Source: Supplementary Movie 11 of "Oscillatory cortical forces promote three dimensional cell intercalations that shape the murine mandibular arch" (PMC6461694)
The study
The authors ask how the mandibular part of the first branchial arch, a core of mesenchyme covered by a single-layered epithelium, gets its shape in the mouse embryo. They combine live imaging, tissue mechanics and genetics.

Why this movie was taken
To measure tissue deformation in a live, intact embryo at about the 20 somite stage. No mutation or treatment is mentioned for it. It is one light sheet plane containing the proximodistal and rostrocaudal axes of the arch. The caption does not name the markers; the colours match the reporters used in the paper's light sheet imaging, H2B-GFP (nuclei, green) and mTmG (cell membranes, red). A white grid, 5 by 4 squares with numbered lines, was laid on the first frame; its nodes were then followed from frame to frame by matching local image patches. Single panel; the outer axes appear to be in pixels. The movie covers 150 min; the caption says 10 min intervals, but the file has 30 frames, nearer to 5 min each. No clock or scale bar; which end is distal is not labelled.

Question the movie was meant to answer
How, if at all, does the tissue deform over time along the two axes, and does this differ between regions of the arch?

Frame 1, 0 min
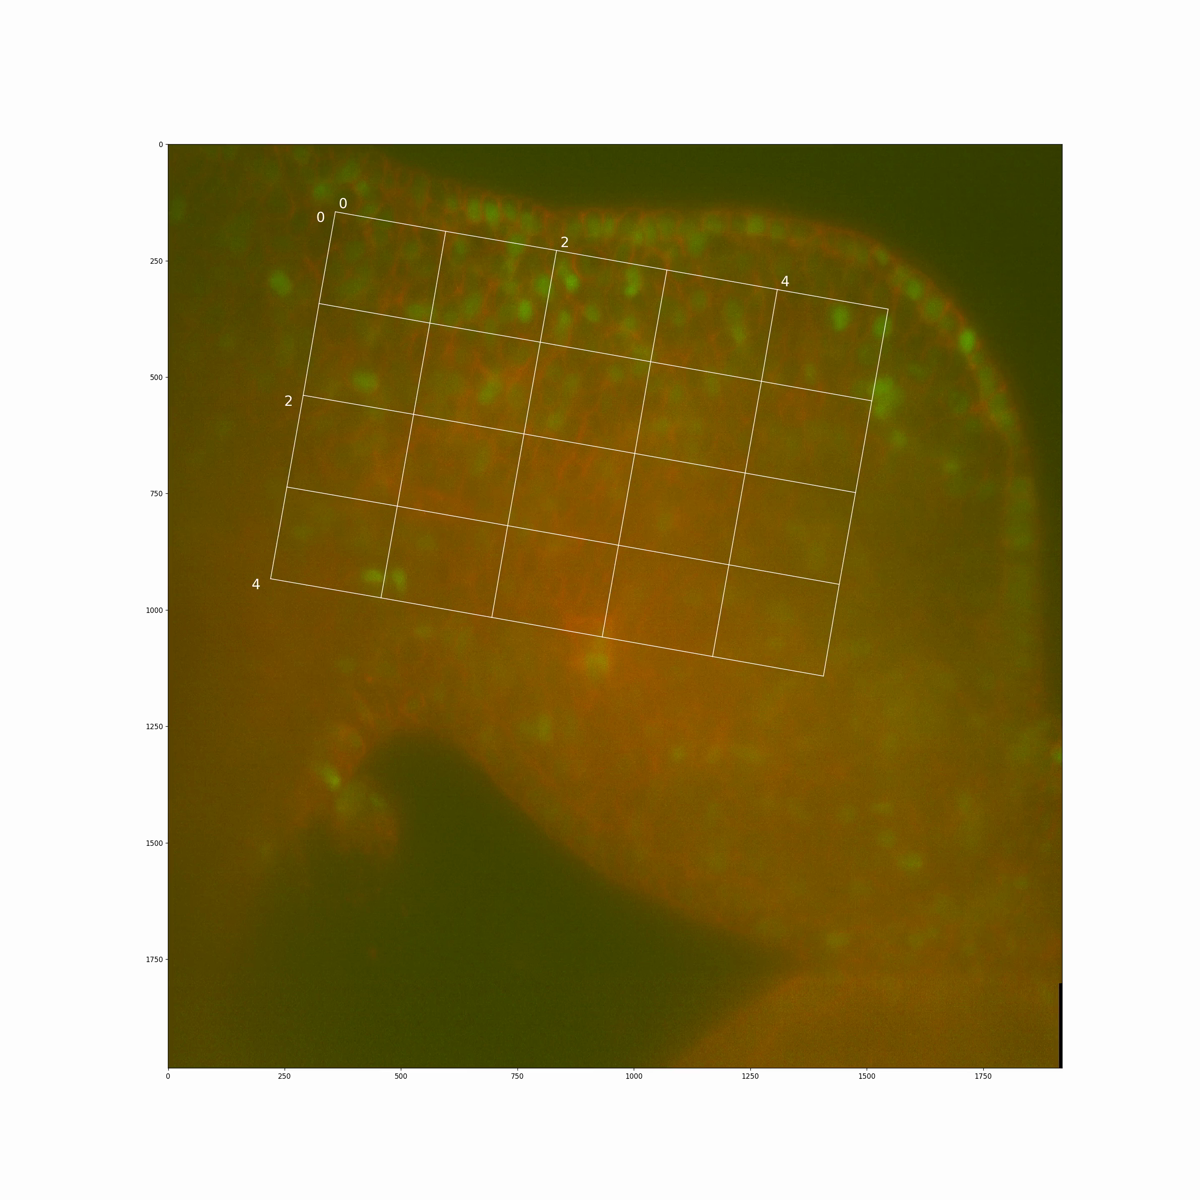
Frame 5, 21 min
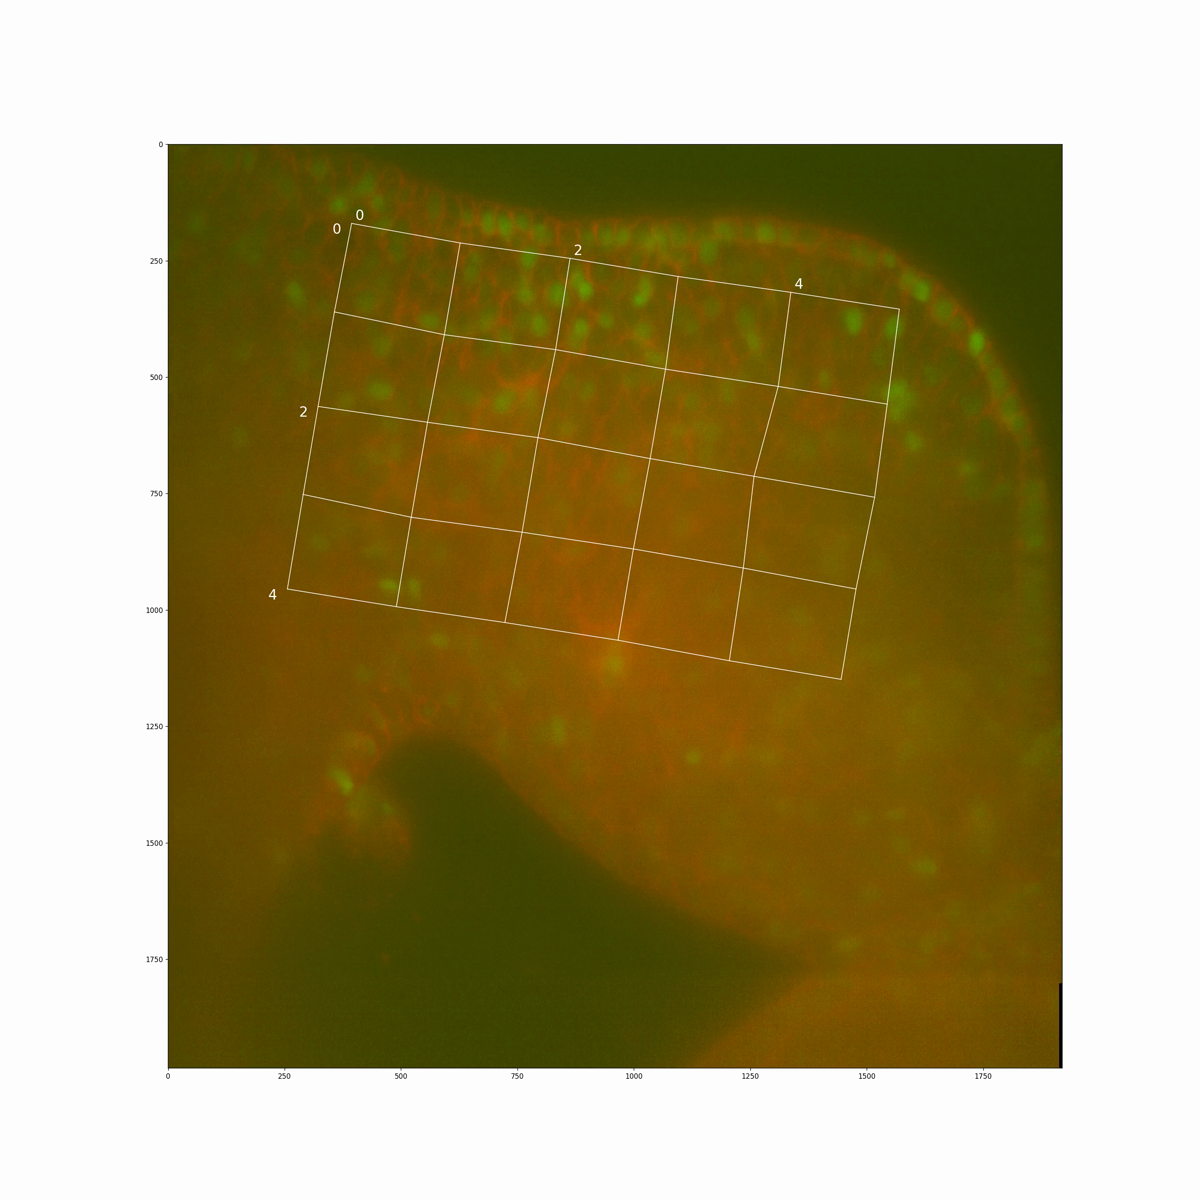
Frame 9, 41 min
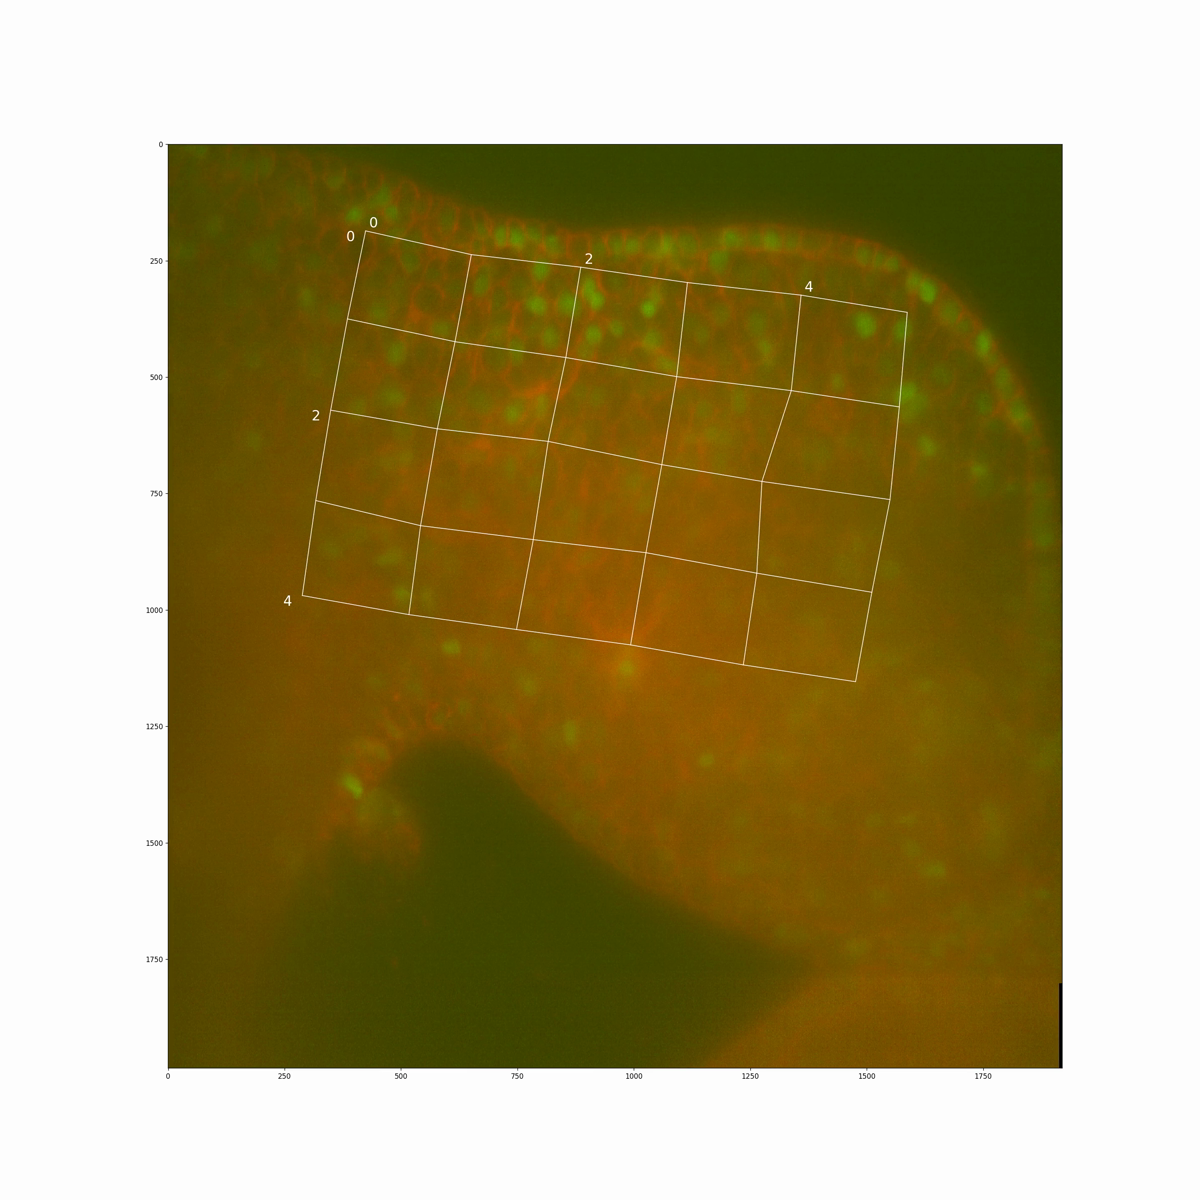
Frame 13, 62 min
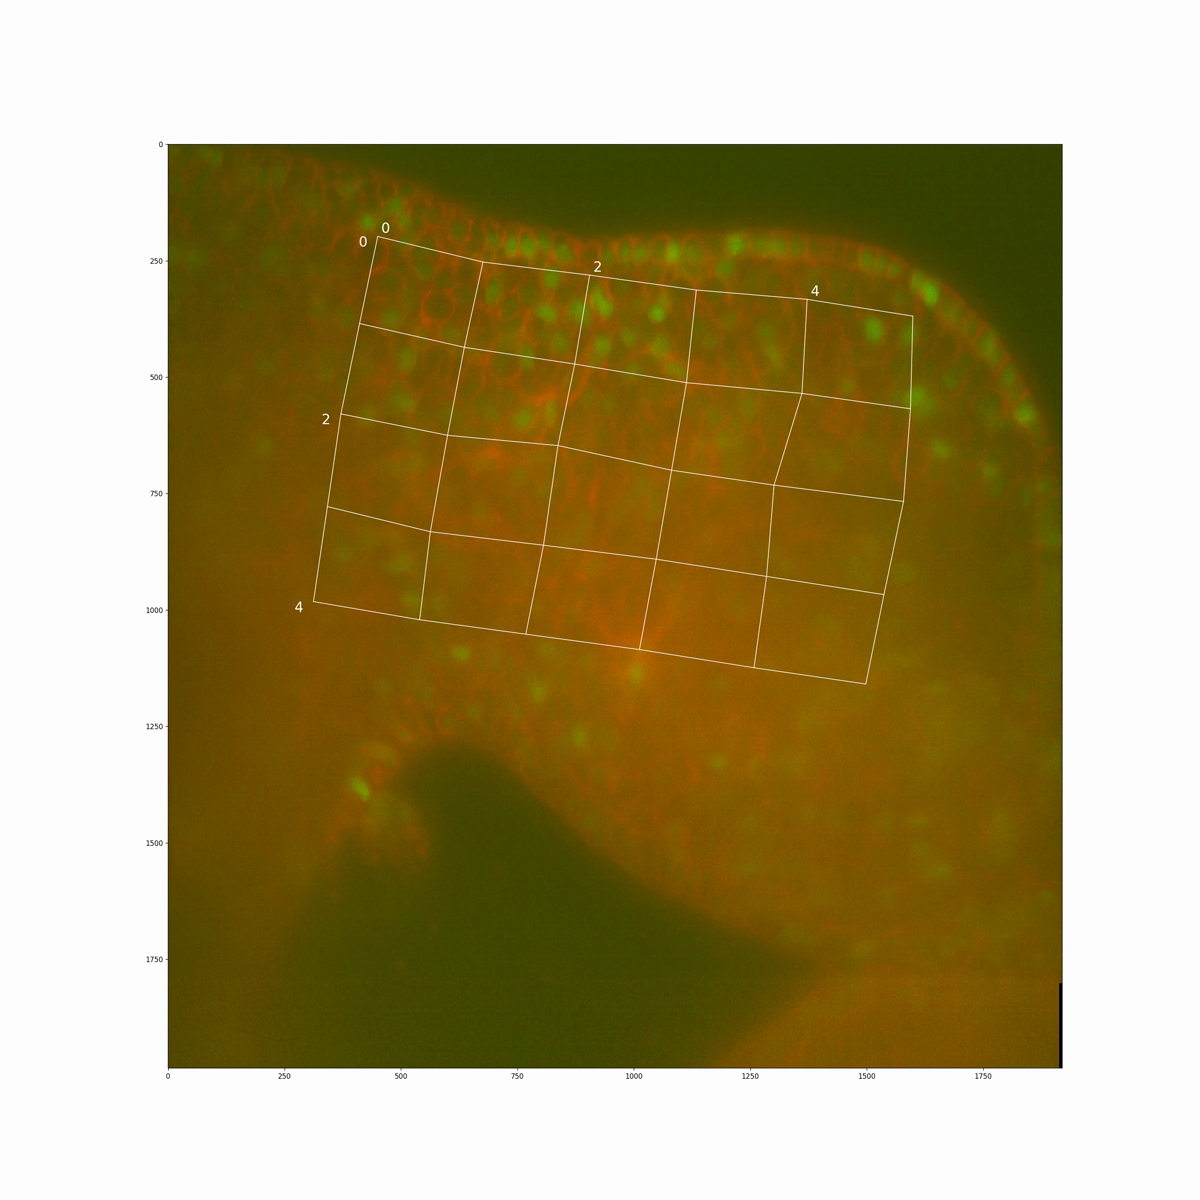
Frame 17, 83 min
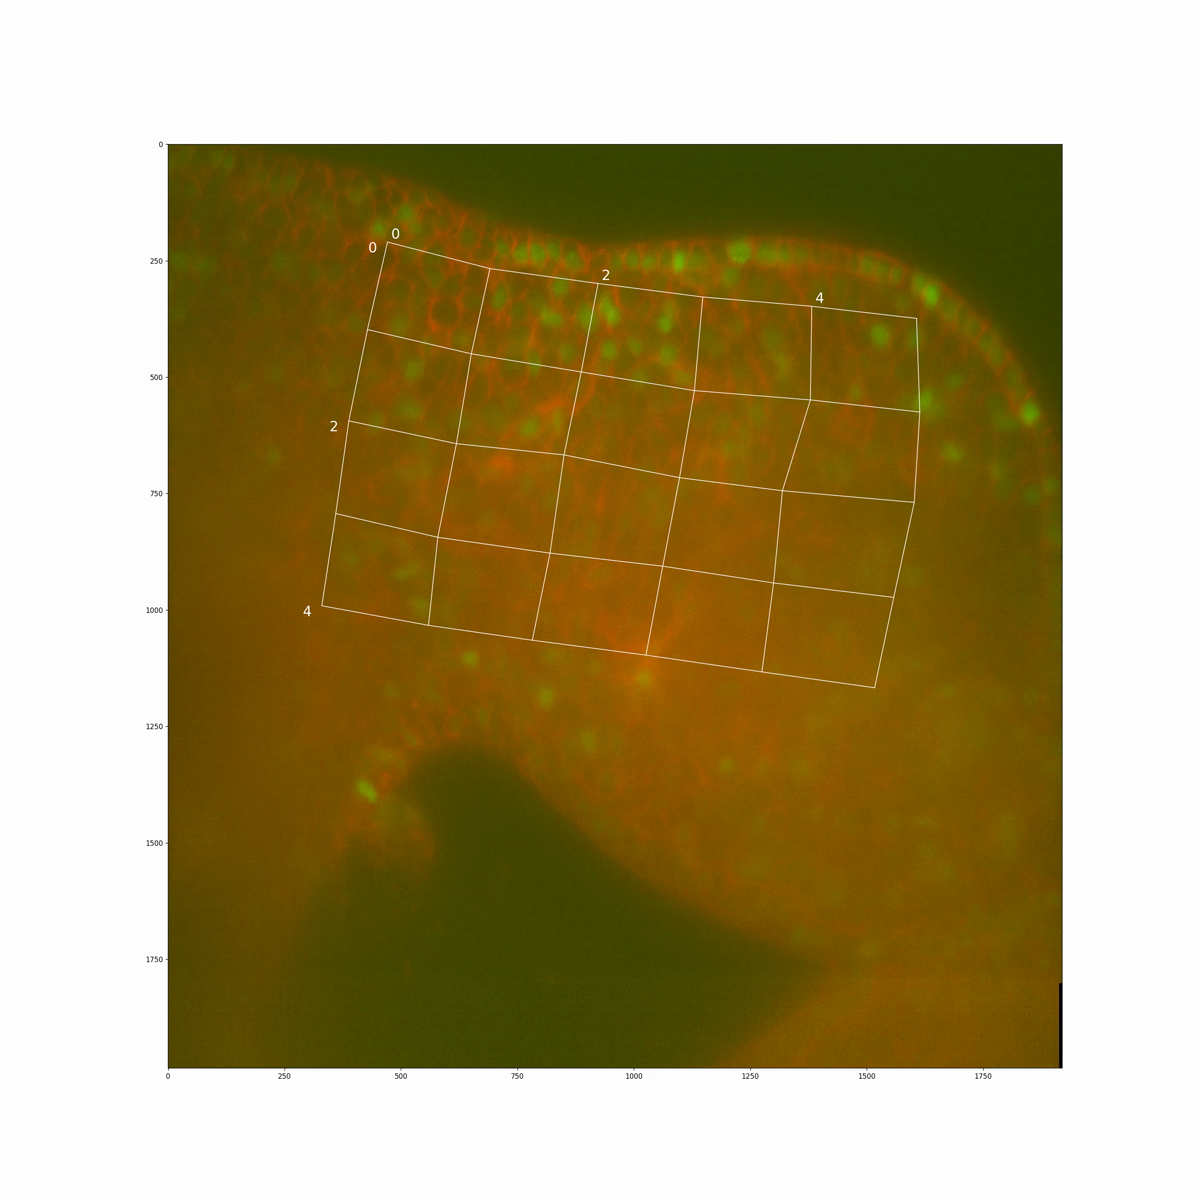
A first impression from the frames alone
Two strain components with different time courses: a surface shortening that dies away and a waist narrowing that does not. Seen: shared distal motion slows steadily, and shortening of the subepithelial side and epithelial row mostly occurs by 83 to 103 min, then nearly stops. Narrowing of the middle continues at a roughly constant pace (about 1.5% at 41 min, 2.6% at 83 min, nearly 4% at 124 min, 4 to 5% at the end), while weak interior lengthening appears mainly late. Inference: the surface shortening could be relaxation or settling after mounting, because it fades with the translation. The narrowing with interior elongation is the better candidate for real morphogenesis. Pooling 0 to 150 min into one strain value would mix the two.

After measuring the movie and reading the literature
Surface shortening fades while jaw-arch waist keeps narrowing
In one live mouse embryo the surface of the early jaw swelling shortens for about 100 minutes and then stops, while the middle keeps narrowing; in a second embryo, bead-like spots show that the fading drift is largely movement of the mount, but the stalling surface shortening is not seen again.

No fixed or longer-settled embryo, bead or depth series exists for this movie, so why the surface shortens is untested. What is seen is a difference in tempo, in 1 embryo. The strip under the rostral epithelium shortens along the arch by 4.6% at 83 min, 5.3% at 103 min and 5.65% at the end, while the waist narrows by about 1.5, 2.6, 3.7 and 4.6% at 41, 83, 124 and 150 min. Tracking the tissue itself, with the grid masked, confirms both in membranes and nuclei. From 103 to 150 min the surface changes by -0.02% (CI -0.29 to 0.44) and the waist by -1.8% (CI -2.8 to -1.1) in red. Late-to-early ratios differ in at least 99% of bootstrap draws in 2 of 2 channels, but decay constants separate only in red, and in green the waist slows somewhat. Interior lengthening fails to repeat in green, and one spatial pattern holds over 93% of the residual shape change.

Movie 12, another embryo and the only testable one of five opened, contains six bead-like spots. They drift with the arch and slow with it, 85% of the way by 60 min, and their spacing shrinks 4.2%. Fading translation, and even apparent contraction, can therefore come from mount or viewing geometry. In Movie 11 the rostral tissue sharpens as the surface shortens (rms 0.04). I infer settling with a changing section at even odds: sharpness also rises in the interior, and Movie 12 shows no stalling, surface-specific shortening. A real brief contraction remains possible.

Waist narrowing in Movie 12 fades in the raw data (-4.45% of -7.4% by 60 min). After bead scaling it is -1.1% in the first hour and -2.0% in the second, following an initial slight widening, with little elongation. The size depends on which spots are used. So persistent narrowing is seen in 2 of 2 embryos, one only after correction. This favours morphogenesis but does not prove it.

The paper plots end-point strain from this movie: waist compression and, undiscussed, the negative rostral row. Its text, Methods and Supplementary Fig. 2 as read give no time course, and no bead subtraction is mentioned for the grid. I did not see Fig. 3c or the Source Data. The waist convergence is the authors' own result; what is added is its tempo and a warning that pooling 150 min may mix in settling, chiefly in the proximodistal average. Bead-referenced volumetric strain and a fixed embryo in the same mount would decide.

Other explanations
Real brief contraction or bending of the rostral surface. For: in both channels; localised, with end PD displacement falling along the surface from 76 to 44 px while deeper rows stay at about 60-72 px. Against: 1 embryo; not repeated in Movie 12, where bead-corrected surface and interior PD strains both become negative late, about -2%. About 0.25.

Passive tissue stress relaxation after mounting, the first reader's proposal. For: fades with translation. Untested: needs fixed and longer-settled embryos. Not separable here from a section change; included in the 0.5.

One process with one time course, differences from tracking error. For: one mode carries 93-95%; green decay constants overlap. Against: late/early ratios differ in >=99% of draws in both channels. About 0.1.

Waist narrowing from section change or, in Movie 12, residual scale error. For: brightness rises through the whole movie; raw Movie 12 fades; bead depths unknown. Against: narrowing is closer to linear (rms 0.044) than to the translation course (0.107) in Movie 11. About 0.3.

Grid-tracking artefact. Rejected for row 0 and waist columns, but dim interior nodes are unreliable: one grid segment +23.7%, node x displacement 49.9 px (grid) against 63.3 (red) and 32.6 (green).

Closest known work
PMC6461694 (source, opened): nearest. Same movie, same end-point strain including waist convergence and the negative rostral row. Left as new: only the time courses, and the bead evidence that a fading component is mixed in.
PMC8481280 (opened by keyword): time-resolved strain-rate maps of zebrafish convergence and extension by light sheet; same idea of strain over time, different tissue, no settling component in the passages read.
PMC13096779 (opened by keyword): light sheet of zebrafish tailbud with feedback tracking; passages read say nothing on decaying drift or strain.
PMC7327709 (abstract only, not opened): stiffness anisotropy in the mouse mandibular arch.
Six searches found no paper separating settling from morphogenetic strain in this arch. That new agarose mounts drift and slow is general laboratory knowledge, not documented by these searches.

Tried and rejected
- Repeated or spliced frames: no identical neighbours.
- Automatic bead search in Movie 12 picked mostly box ticks; that fit was discarded. Six spots were used, beads by appearance only.
- Full affine bead correction depends on two caudal spots, so the isotropic scale was used.
- Outline width at u=1, 1.5, 2 and 3 jumped or was noisy late.
- Green interior tracks in dim tissue are unreliable.
- Movies 5, 7, 13, 30: cropped or rotating renderings, drift-corrected tracks, or a mutant without usable fiducials.
- Time base assumed 30 frames over 150 min; with 10 min steps times roughly double but curve shapes stand.
- My first version called the waist result steadier, the interior lengthening firmer and the focus explanation likelier than these results allow; all three are lowered.

